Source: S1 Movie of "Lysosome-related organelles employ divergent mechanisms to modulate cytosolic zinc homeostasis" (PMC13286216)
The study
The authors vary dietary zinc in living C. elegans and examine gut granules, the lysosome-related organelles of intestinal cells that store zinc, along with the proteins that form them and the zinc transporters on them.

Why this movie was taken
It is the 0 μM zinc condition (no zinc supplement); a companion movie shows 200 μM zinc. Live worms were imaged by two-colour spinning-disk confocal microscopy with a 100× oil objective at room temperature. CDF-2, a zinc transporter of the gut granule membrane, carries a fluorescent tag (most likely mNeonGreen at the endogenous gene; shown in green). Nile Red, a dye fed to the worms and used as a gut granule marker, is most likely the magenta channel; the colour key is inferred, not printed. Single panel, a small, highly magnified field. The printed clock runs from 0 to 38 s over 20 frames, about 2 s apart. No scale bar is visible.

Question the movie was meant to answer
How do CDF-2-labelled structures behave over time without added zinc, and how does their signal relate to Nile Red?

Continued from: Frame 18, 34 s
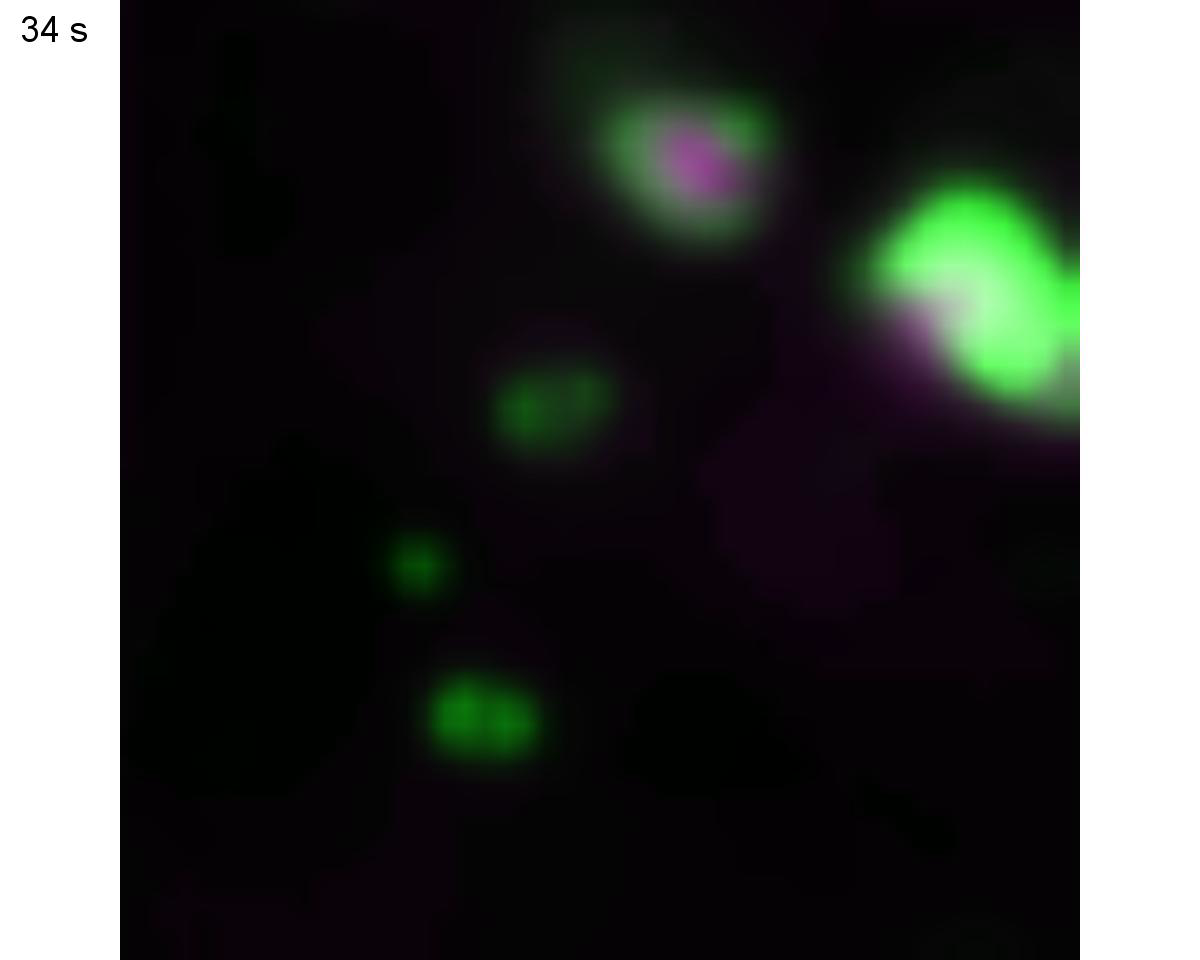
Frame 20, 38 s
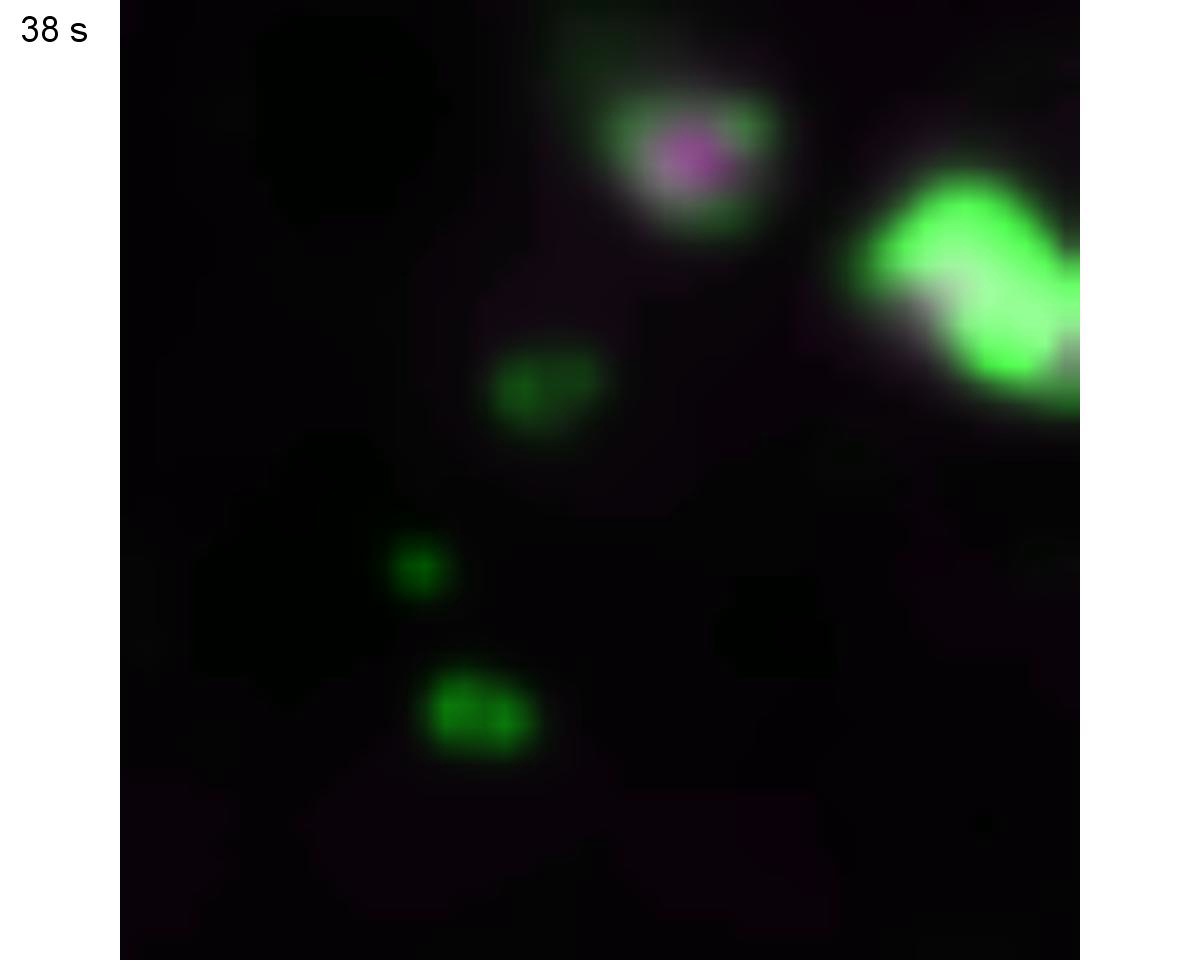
The CDF-2-rich neighbour keeps both its curved recess and its raised Nile Red to the end. The dye-only fringe at the recess fades after 34 s, but the Nile Red inside is as strong at 36 s and only slightly weaker at 38 s, overlapping CDF-2 more. Dye was therefore not lost. The new view persists, as expected if the focal plane moved to a dye-rich part of the organelle, and it fits two pressed-together compartments or two overlapping organelles. It gives no evidence of dye uptake.

In the granule, the Nile Red core dims at 36 s, then broadens and leans away from the large neighbour by 38 s, overlapping the CDF-2 rim. This is another reversal like the earlier ones, so motion of the contents or between channel exposures remains likelier than remodelling.

The nearest small body edges toward the granule but stays well separated, and its two lobes blur as it dims. The smallest hardly moves. The third body's two lobes stay distinct, neither fusing nor parting.

Over 38 s without added zinc, these small bodies remain confined and never visibly dock. Only the nearest has shown Nile Red repeatedly, and weakly. Slower or rarer delivery of CDF-2 could still occur beyond this small field or short recording.

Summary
Intestinal gut granules store zinc. From earlier work, CDF-2 moves zinc into the lumen, ZIPT-2.3 returns it to the cytosol, and CDF-2-bearing vesicles are thought to enlarge the expansion compartment in high zinc [PMC13692797]. Here, without added zinc, one granule keeps a CDF-2 rim, open toward its neighbour, around a Nile Red core from 0 to 38 s. The core shifts and changes shape, notably becoming an oblique band at 30 s, then rounds up again, while the CDF-2 pattern hardly changes. A CDF-2-rich neighbour, partly out of view, holds Nile Red throughout; from 34 s its dye signal more than doubles and a curved recess persists. Three smaller CDF-2 bodies, probably vesicles or immature granules, jostle with reversals. The smallest nears the third, springs back by 18 s, moves away by 22 s and steps back by 30 s. The nearest to the granule shows two lobes, faint at first and deepest near 28 s, but none visibly divides, fuses or docks. At 34 s the granule and nearest body dim while the neighbour, third and smallest brighten, which suggests focus or tilt, not transporter turnover.

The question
The movie answers partly. CDF-2 surrounds dye in the granule, overlaps dye in the neighbour, and marks two small bodies without clear dye. The nearest body has weak, recurring Nile Red, clearest at 14, 24 and 28 s and near background by 30 s; it may be its own or from an overlapping organelle. Over time, CDF-2 structures stay separate and move locally: the distance from the nearest body to the granule varies by only about 6% and ends near its starting value. In the 200 μM movie, by contrast, one small CDF-2 body moves away from a granule, lies against a large CDF-2-rich structure by about 20 s, and is lost in its outline at 28 s. A bump returns at 30 to 32 s, so even there fusion is not proved. One small field over 38 s for each condition cannot show that zinc causes this difference.

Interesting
1. The nearest body, and more shallowly the third, shows two CDF-2 lobes; dye sits between the nearest body's lobes at 24 s. Each may be one vesicle with CDF-2 in its membrane and a dye-poor lumen, or two touching vesicles. Confidence: moderate for the lobes, low for the interpretation. Test: super-resolution z-stacks with a second membrane marker such as GLO-1, and an untagged control for autofluorescence.

2. The neighbour has far more CDF-2 relative to Nile Red than the granule, even though its CDF-2 signal is saturated and its dye comparable. It may contain an expansion-like compartment even without supplement, or be several touching organelles. Confidence: high for the difference, low for identity. Test: LysoTracker with a zinc probe such as FluoZin-3, then correlative electron microscopy.

3. The smallest body repeatedly moves toward and away from the third, ending near its starting spacing. This could reflect tethering, or confinement by crowded cytoplasm. Confidence: low, from one pair. Test: faster volumetric tracking of many pairs, using relative positions to cancel worm movement, with cytoskeletal or tethering-factor knockdown.

